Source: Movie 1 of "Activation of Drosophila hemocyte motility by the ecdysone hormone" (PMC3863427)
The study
The authors look at the shape, distribution and movement of hemocytes around the start of metamorphosis, in whole animals and in culture, and test whether ecdysone and its receptor play a part.

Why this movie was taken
It is the in vivo record of the late third-instar larval stage, with no hormone added and no dominant-negative receptor expressed. Genotype: w; pxn_GAL4-UAS_GFP; crq_GAL4-UAS_GFP, so hemocytes are green. The larva was mounted ventral side down on double-sided tape and imaged through the cuticle. Single panel; each frame is a projection of a Z-stack, one stack every 3 min, stated to run for 1.5 h. The printed clock goes from 00:00 to 51:00 in the last usable frame (read as minutes:seconds). Scale bar 0.25 mm. Body orientation is not marked.

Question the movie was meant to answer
Where are the hemocytes at this stage, and how much, if at all, do they move over time?

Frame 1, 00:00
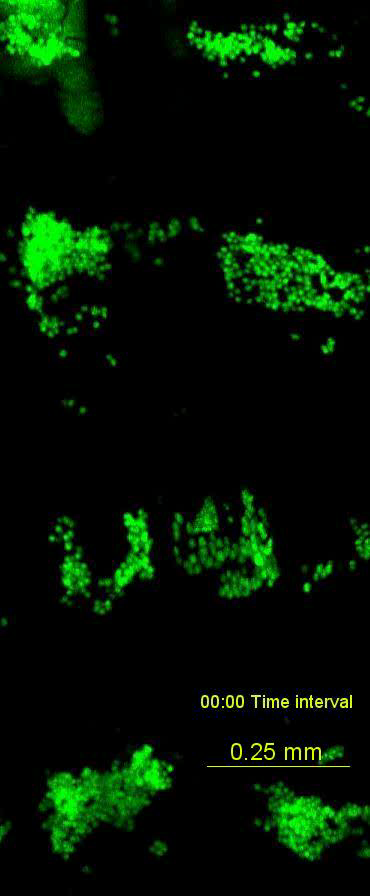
The cells on view are mainly plasmatocytes, the macrophages of the fly larva, because peroxidasin (pxn) and croquemort (crq) drive the GFP that marks them. Larval hemocytes are known to divide between a pool carried in the hemolymph, pumped by the dorsal vessel, and a sessile pool held against the inner body wall in segmental pockets between epidermis and muscle. Other work shows that peripheral neurons help keep them there, and that sessile cells can exchange with the circulation. At metamorphosis, hemocytes disperse and help clear dying larval tissue. The study asks whether ecdysone triggers that switch; this untreated late larva supplies the baseline.

At the start, the hemocytes are largely in the sessile arrangement. They form dense paired patches in four rows roughly 0.4–0.5 mm apart, matching segmental repeats, with only scattered cells between them. Because the larva lies ventral side down, these are probably dorsal or dorsolateral patches. Most individual cells look compact and rounded, with no obvious long protrusions, though the resolution would hide fine ones. The smooth, dim, elongated body near one patch is far larger than a hemocyte, probably another tissue with weak expression or autofluorescence. One frame cannot show whether the cells are attached or moving.

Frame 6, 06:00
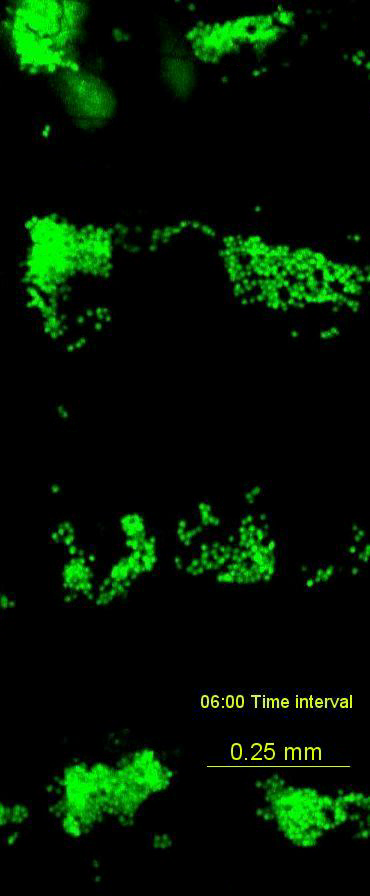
The sessile hemocytes stay in their segmental patches over these 6 min, with no sign of dispersal. The broad second-row patch shifts by less than 5 µm and keeps its outline and many internal gaps, as expected if the cells are held to the body wall and to each other. Rows at the ends move more: both fourth-row patches shift about 12–19 µm toward row three, and the first-row patch away from the corner tilts and moves about 19 µm away from row two. Such shifts of whole patches are better explained by the body wall contracting or rolling, carrying attached cells, than by individual migration. The streaked cells in the third row at 00:00 now look round, so that elongation was probably motion during the Z-stack.

One small clump of about three cells behaves differently. It moves about 23 µm toward the broad second-row patch and changes shape, while the patch and a single cell beside the clump move about 5 µm or less; a short crawl or a loosely held clump pivoting are both possible. Between rows one and two, a few cells appear at 03:00 and a pair at 06:00; they may be drifting in hemolymph, but 3-min sampling cannot tell. The dim body shortens and a second appears nearby, probably internal organs shifting beneath the wall.

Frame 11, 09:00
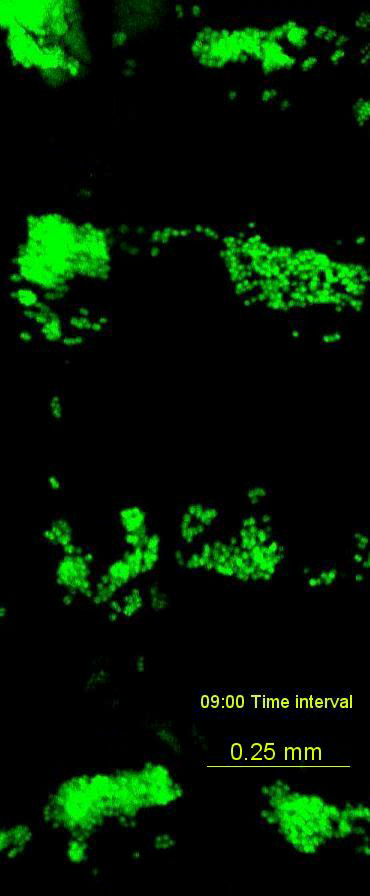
The sessile hemocytes remain in their segmental patches while the body wall beneath them swings back. Both fourth-row patches move about 13–17 µm away from row three, reversing their earlier shift, and the first-row patch away from the corner returns about 24 µm toward row two. One fourth-row patch also thins from about 95 to 80 µm along the axis on which the segments repeat and widens by roughly a tenth, yet stays one coherent sheet. Local muscle contraction or rolling, deforming the wall with its attached cells, fits this reversible, shared movement better than crawling. The patch's brighter signal probably reflects tighter overlap or a change in depth, since new GFP is unlikely to accumulate so quickly.

The broad second-row patch barely changes, and the chain of cells beside it keeps its layout. The small clump below it now shifts only about 9 µm, and the single cell beside the clump stays put, which suggests attachment to the wall itself, not only to neighbouring hemocytes.

Small groups appear below a third-row cluster, and faint ones between rows three and four. They could be drifting hemocytes or cells brought into view by wall movement. The large dim bodies move again, consistent with shifting internal organs.

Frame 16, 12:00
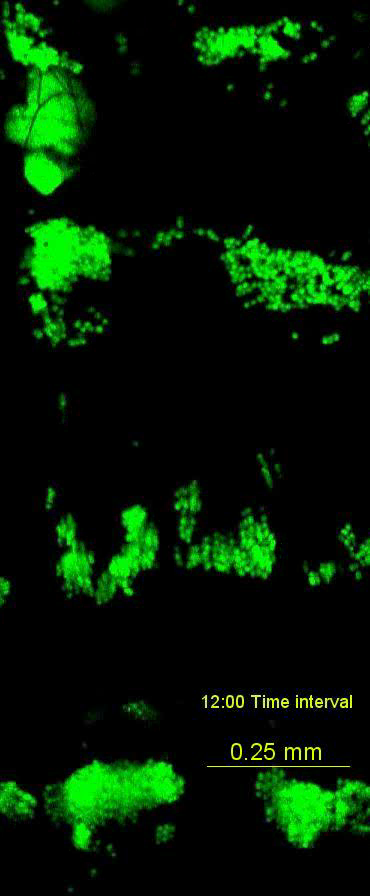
The hemocytes stay in their segmental patches even as an internal organ slides past them, which suggests they are held to the body wall rather than to the viscera. A smooth, lobed body about 0.16 mm wide, far too large to be a blood cell, advances roughly 0.2 mm along the body axis from the first row toward the second. It may be salivary gland, where many GAL4 lines are expressed off target (PMC12071433), a lobe of fat body, which hangs in the hemolymph as sheets of cells (PMC12885378), or gut; the dark lines dividing it could be borders between large cells, tracheae or folds. As it moves, granular hemocytes stand out where the first-row corner patch had looked solid, so some of that earlier brightness was probably this organ.

Body-wall contraction probably moves the hemolymph and pushes the organ along: in the same step both fourth-row patches shift about 12–22 µm toward row three. Third-row hemocytes look stretched along the same axis, best read as movement during the Z-stack, not spreading. The broad second-row patch again keeps its shape, while its neighbouring chain is slightly rearranged. I see no dispersal.

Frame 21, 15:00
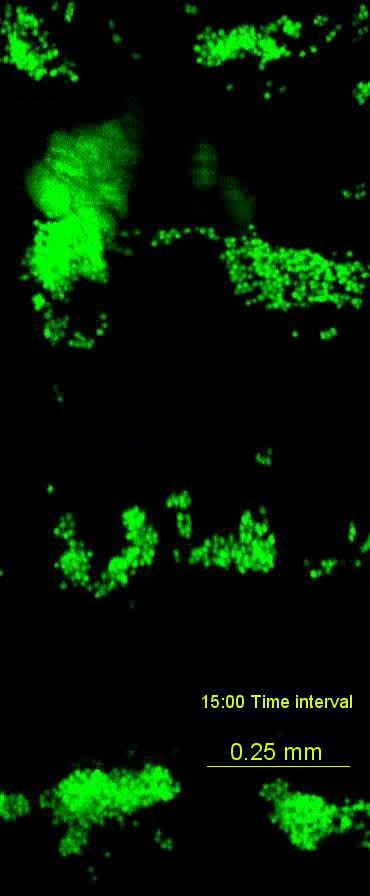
The second-row hemocytes hold their places while the lobed organ slides up to and partly under or over their patch, strengthening the case that they are anchored to the body wall rather than carried by viscera or hemolymph flow. Small cell-free gaps inside the patch, its lower edge and the neighbouring chain of cells all keep nearly the same positions. The body of the patch is no brighter than before the organ reached it, so its brightness comes mainly from densely packed or overlapping hemocytes, not from organ signal added by the projection or from newly recruited cells.

The organ advances another 0.05–0.1 mm and looks folded and blurred, probably because internal pressure or body-wall contraction is still moving it during the stack. Fainter bodies appear near the other second-row patch, likely more organ tissue coming into view. With the organ gone, the first-row corner patch resolves into separate compact cells. Third-row hemocytes look rounder again, supporting motion rather than spreading as the cause of their earlier stretch. The hemocytes show no dispersal.

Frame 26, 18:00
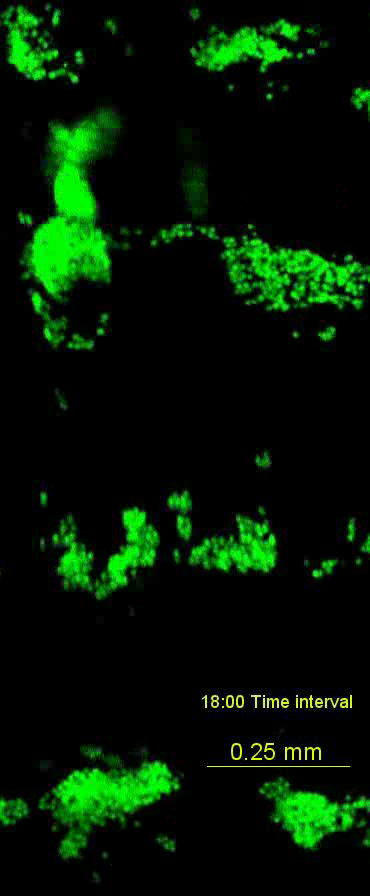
The second-row hemocytes stay anchored while the organ beside them changes shape, so large internal movements still do not dislodge them. Just above the patch, the organ goes from a broad, folded mass about 0.17 mm across to a bright lobe of about 0.07 mm, pinched off from a dimmer forked part. Gut contraction could do this, but so could a salivary gland or fat-body lobe twisting or partly sinking out of the imaged depth. Its advance toward the next segment has largely stopped.

As organ signal shifts to one side of the patch, compact cells become distinguishable on the other, while the patch's overall brightness hardly changes. The organ therefore hides cell outlines where it overlaps but adds little to the patch's signal. A few cells at its outer upper edge were probably uncovered too.

The broad second-row patch and neighbouring chain barely change. A few cells below the organ-covered patch and in row three look stretched, most likely from slight wall movement during the stack. Faint cells beside the fourth-row patch probably moved into view; they do not amount to dispersal.

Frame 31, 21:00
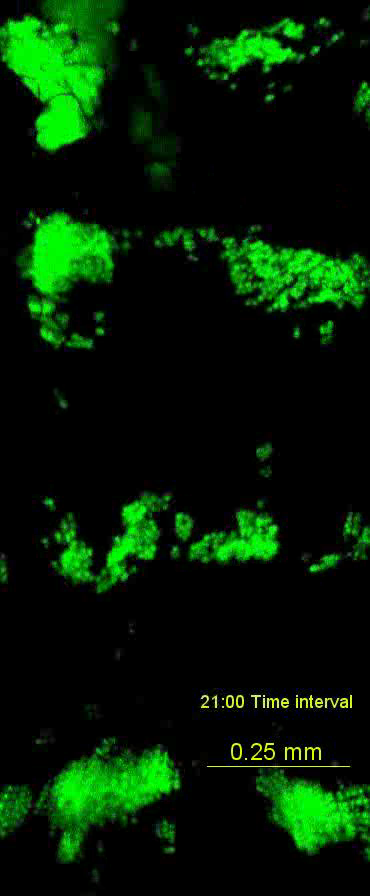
The lobed organ has slid back, and the second-row hemocytes again stay behind, so the viscera move both ways past blood cells that hold to the body wall. The bright lobe above the patch is gone, leaving a dark gap of about 0.1 mm, while a broad, lobed mass with dark dividing lines covers the first-row corner patch again. Body-wall contraction or gut movement probably shuttles it; the lobing would suit salivary gland or fat body, but its identity remains open. The second-row patch stays as bright after the lobe withdraws, as expected if densely packed hemocytes make most of its signal.

Row three rearranges most. Both clusters shift about 10–12 µm toward row two, and one of them, an open ring about 135 µm tall at 00:00, is now a compact band of about 75 µm as its upper loose cells leave that position or join other groups. Its neighbour flattens far less, so folding of the wall beneath one cluster, a depth change, or short movements of the cells themselves could explain it.

Hemocytes in the broad second-row patch and both fourth-row patches look smeared or doubled, probably because the wall moved during the stack, and more cells show at the fourth-row edges for the same reason. The segmental pattern persists without dispersal.

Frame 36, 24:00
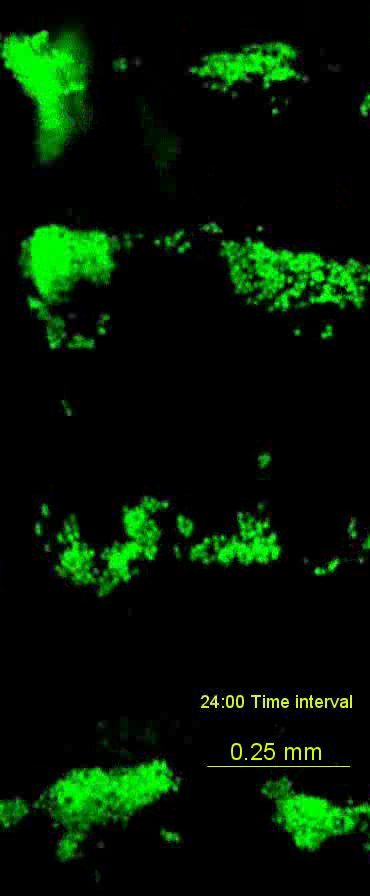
The hemocytes settle back into crisp, compact cells within the same segmental patches, so the blurring at 21:00 came from the wall moving, not from cells spreading or leaving. The broad second-row patch again resolves into separate round cells with its outline largely kept, and doubled cells below it and above row three are single again. Fourth-row patches sharpen and shrink, and the extra cells at their edges mostly recede, as expected if that apparent gain was motion.

The wall has not simply returned to its starting shape: the first-row patch away from the organ moves about 30 µm toward row two as a unit and flattens along the body axis from roughly 110 to 90 µm, probably through local contraction. Its coherent part keeps its width of about 0.19 mm; only the loose cells trailing from its outer end drop from view, which may be a change in depth. A few cells in the second-row chain also change position, so looser attachment there is possible.

The organ becomes a smooth, tapering streak, probably because it is moving or changing depth. The organ-side second-row patch stays bright while its darker notch fills in, probably as packed cells shift in depth with the wall.

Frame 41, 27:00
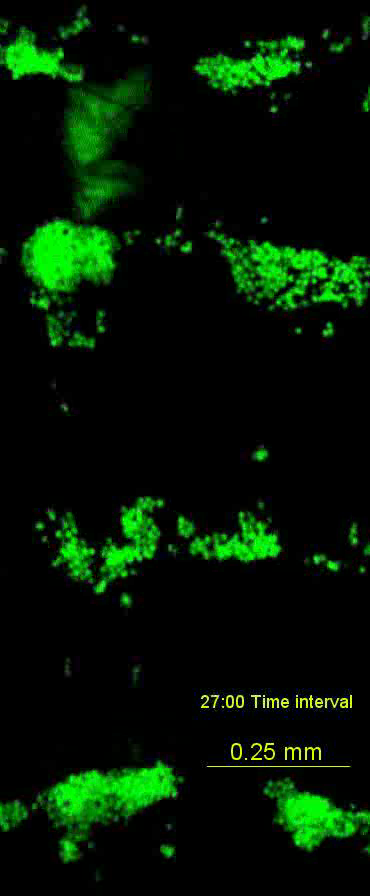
The visceral organ slides back toward the second segment, completing a there-and-back-and-there-again cycle, while the hemocytes stay with the body wall. Its leading tip advances about 0.1 mm, and the organ now spans much of the gap between rows one and two as a dimmer, pleated body, probably folded or lying deeper. Repeated shuttling fits body-wall contractions or gut movements better than one-way displacement. As it leaves, the first-row corner patch again resolves into compact cells, and nearby groups appear, probably uncovered or brought into view by wall movement.

The organ-side second-row patch keeps a small internal gap in place but becomes rounder as its tapered lower end broadens, so the wall or tissue beneath it probably deformed. The broad patch on the other side barely changes.

A small cell group appears below row three, with faint streaks farther down, and one isolated group beneath row four shifts about 25 µm. These could be loosely held or drifting cells; there is still no collective dispersal.

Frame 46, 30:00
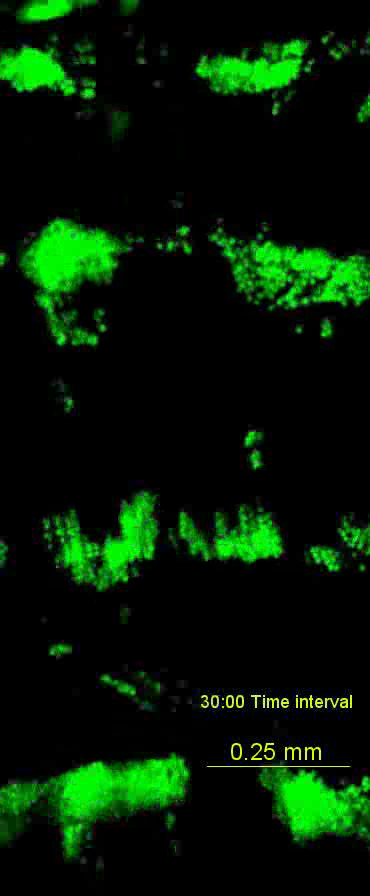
The body wall seems to be moving again, most strongly under rows three and four, and it carries the hemocytes with it without scattering them. Row-three cells become parallel, comb-like streaks aligned with the body axis. This is best read as the same cells recorded repeatedly while the wall moved during the Z-stack, since neighbours stretching in parallel would be unlikely if each cell were crawling or spreading independently. Row-four patches blur as well, while the broad second-row patch largely keeps its outline, so the movement is probably regional.

The visceral organ has left the gap between rows one and two, leaving only a faint remnant. A bright, smooth body now enters beyond row one, probably the same organ pulled back, though it could be another. The organ-side second-row patch stays bright without it, which favours densely packed hemocytes, although hidden tissue remains possible.

The isolated cell group above row three looks doubled, probably from motion, and new streaks between rows three and four could be drifting cells or displaced wall. The segmental pattern persists.

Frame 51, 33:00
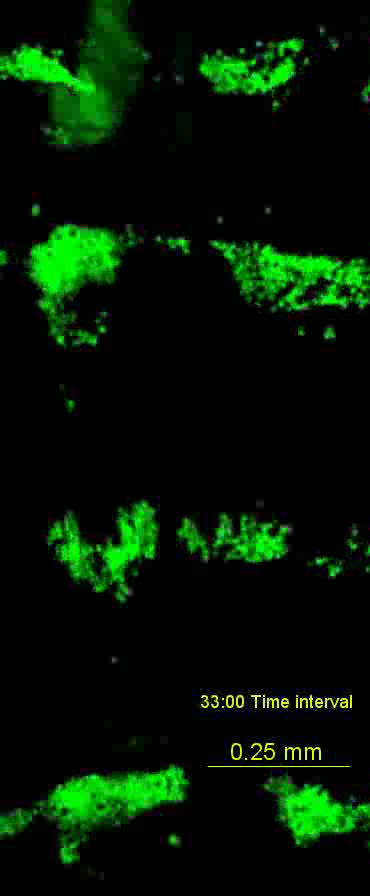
The sessile hemocytes come back into focus as separate, compact cells in their segmental patches, so the 30:00 streaks did not mark spreading or departure. The row-three combs collapse into granular clusters at nearly the same positions, and row-four patches regain cell-scale texture, as expected once the body wall moves less during the stack.

The organ-side second-row patch also looks less solid, with small dark gaps between cells. This supports densely packed hemocytes, blurred by motion, over hidden organ tissue as the main source of its earlier brightness.

Meanwhile a smooth, dim organ about 0.1 mm wide extends past the first-row corner patch, probably the visceral body shuttling back. That patch now tapers toward it, perhaps because wall and organ press together, although overlap hides the boundary.

The isolated pair above row three and the streaked cells below it disappear. They may have drifted off in hemolymph or left the imaged depth, so a loosely held minority is possible beside the stable patches.

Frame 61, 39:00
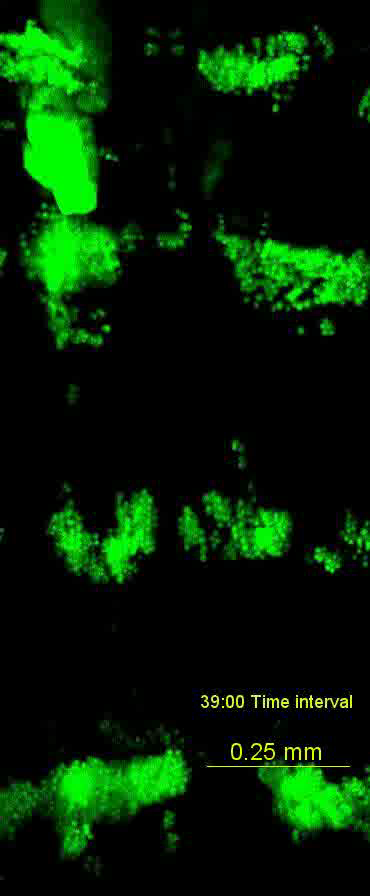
The visceral organ surges back toward the second segment, yet the second-row hemocytes keep their places. The organ first narrows and fades by 36:00. By 39:00 a very bright, smooth body about 0.12 mm wide and 0.18 mm long fills the gap down to the edge of the organ-side second-row patch. A jump within one 3-min step fits pressure or contraction pushing the organ along and up against the cuticle, which would also explain its brightness, though a different lobe or organ could have rolled into view.

The body wall does move in the same step: both fourth-row patches shift about 19–31 µm toward row three, one of the largest patch movements so far, and row three follows by about 6–13 µm while row two stays fixed. A graded shift of whole patches fits the wall shortening along the body axis with its attached cells, and makes contraction a likelier driver of the organ.

The first-row corner patch broadens from its taper into streaky layers, probably through wall movement and organ overlap. The organ-side second-row patch blurs and brightens where it faces the organ, while its lower tail and small gaps stay put.

A small cell group reappears above row three, about 30 µm to the side of where the earlier pair sat, so that pair may simply have left the imaged depth.

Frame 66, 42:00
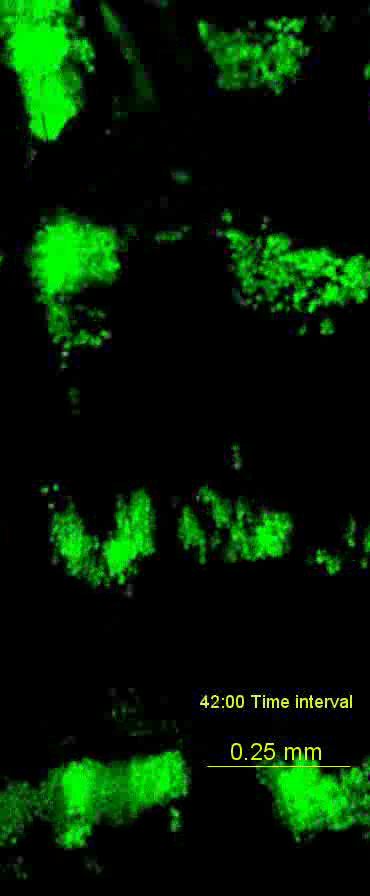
The visceral organ recoils toward the first segment, and the second-row hemocytes again stay put, so even contact with a fast-moving organ did not pull them off the wall. Its tip withdraws about 0.13 mm in one 3-min step, reopening a dark gap and covering the first-row corner patch. Contraction and relaxation of the body wall or gut probably drive this repeated shuttling. The organ-side second-row patch stays bright and blurred after the organ leaves, so overlap with its visible part does not explain that brightness; dense cells or hidden tissue still could.

The first-row patch away from the organ changes most: its inner corner reaches about 50 µm farther from row two and the cells look less tightly packed, probably because the wall beneath stretched. The hooked chain in row two loses its upper cells and flattens to a short line, so those cells may be loosely held or out of the imaged depth. The broad second-row patch and rows three and four keep their layout, with no dispersal.

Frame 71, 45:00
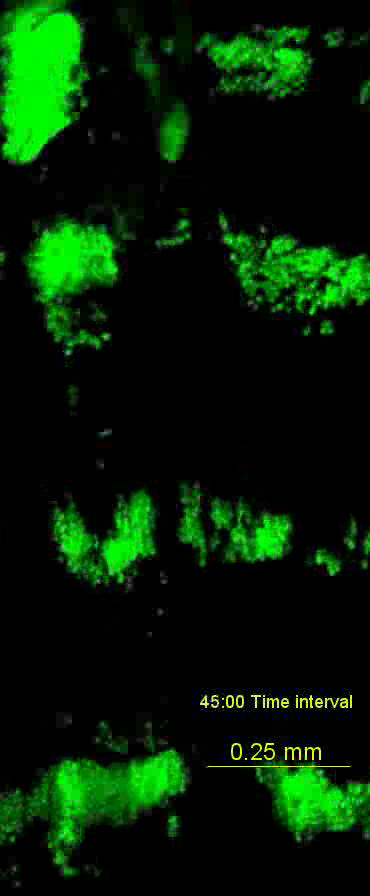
The second-row hemocytes remain anchored, and the hooked chain beside the broad patch recovers the upper cells it lost at 42:00. Their return to nearly the same place makes a temporary change in depth more likely than the loose attachment I suggested. The first-row patch away from the organ also partly recovers, with its inner corner moving about 30 µm back toward row two and its cells packing closer, as expected if the stretched body wall relaxed.

The visceral organ smooths and broadens over the first-row corner patch, its tip advancing roughly 35 µm, while a separate oval body about 0.1 mm long appears beside it, probably another lobe or organ rolling into view.

The isolated group above row three vanishes again and specks appear elsewhere near that row; drift or depth change could explain both. One fourth-row patch extends its lower tail by about 50 µm, perhaps through local wall movement or a few cells shifting. The segmental patches otherwise persist without dispersal.

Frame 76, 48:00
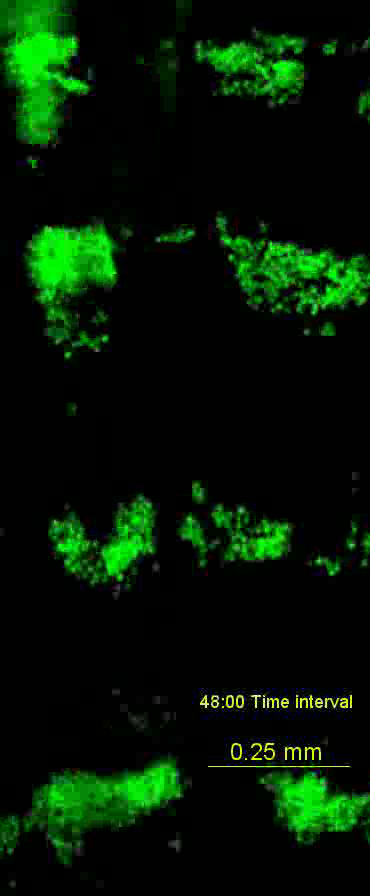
The visceral organ sinks or slides away from the cuticle, while the hemocytes keep their segmental places. Its broad, bright mass over the first-row corner patch becomes a narrower, dimmer column, its tip withdraws about 30 µm, and the oval body beside it disappears. Loss of signal with so little retreat suggests a change in depth as well as sliding. The brighter, irregular band left across it is probably the corner hemocytes showing again, though a fold of the organ could look similar.

The hooked chain flattens again, as at 42:00; this reversible change fits wall folding or depth better than cells detaching. Row-three streaks resolve into rounder cells, so the wall probably moved less during this stack. The fourth-row tail I noted at 45:00 fades and shortens, making migration there unlikely. Specks around row three vanish, through drift or depth change. Both second-row patches hold, with no dispersal.

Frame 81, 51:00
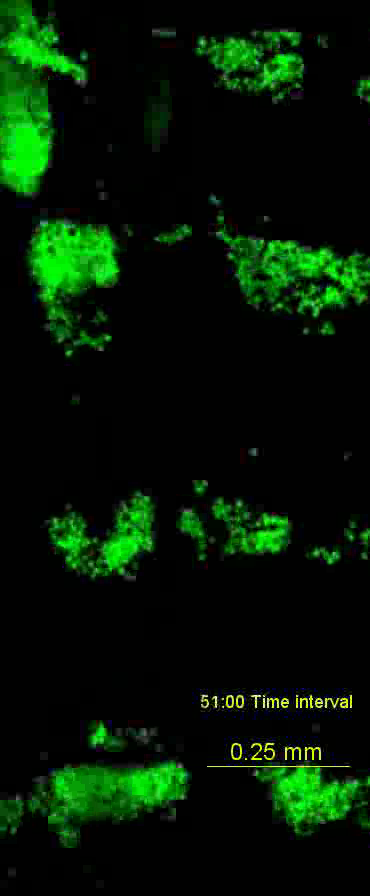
The visceral organ slides toward the second segment again while the sessile hemocytes stay in their segmental patches. Its smooth, bright tip advances about 90 µm and shifts sideways, but the irregular band at the first-row corner stays behind with its side arm, moving only about 25 µm the other way. This supports reading the band as wall-attached hemocytes rather than an organ fold.

The organ-side second-row patch regains cell-scale texture and small dark gaps in its upper part, again favouring densely packed hemocytes over hidden organ tissue as the main source of its brightness. The broad patch barely changes, row three shifts about 10 µm as a unit, and one fourth-row patch levels out, probably with the wall. A small group appears above it, through drift or depth change.

Across these 51 min, the late larva's hemocytes remain largely sessile, with no collective dispersal. Short crawling within patches would be hard to resolve, and this untreated animal alone cannot test ecdysone's role.

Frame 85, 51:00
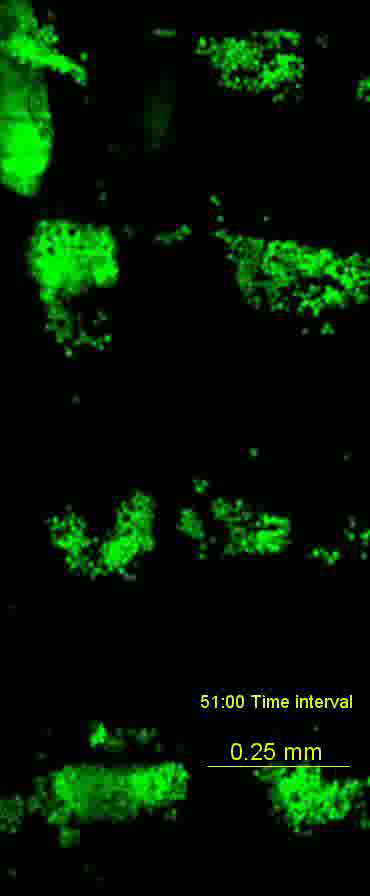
The hemocytes show no new behaviour here: the clock still reads 51:00, and the patches, the visceral organ and even the isolated cells occupy the same positions, so this is the same moment in the animal and not a further period of stillness.

The second-row and fourth-row patches nonetheless look more granular, and a few faint specks appear between rows. With no time elapsed, these differences come from image encoding. That tempers my earlier readings: small changes in cell texture or gaps, and single faint specks coming and going, are weak evidence for cell packing, wall motion or drifting hemocytes. The sharper view does still favour densely packed, compact cells in the organ-side second-row patch.

The stronger conclusion rests on the patches keeping their segmental places while the organ shuttled past: hemocytes remain largely sessile over the 51 min recorded, with the rest of the stated 1.5 h unseen.

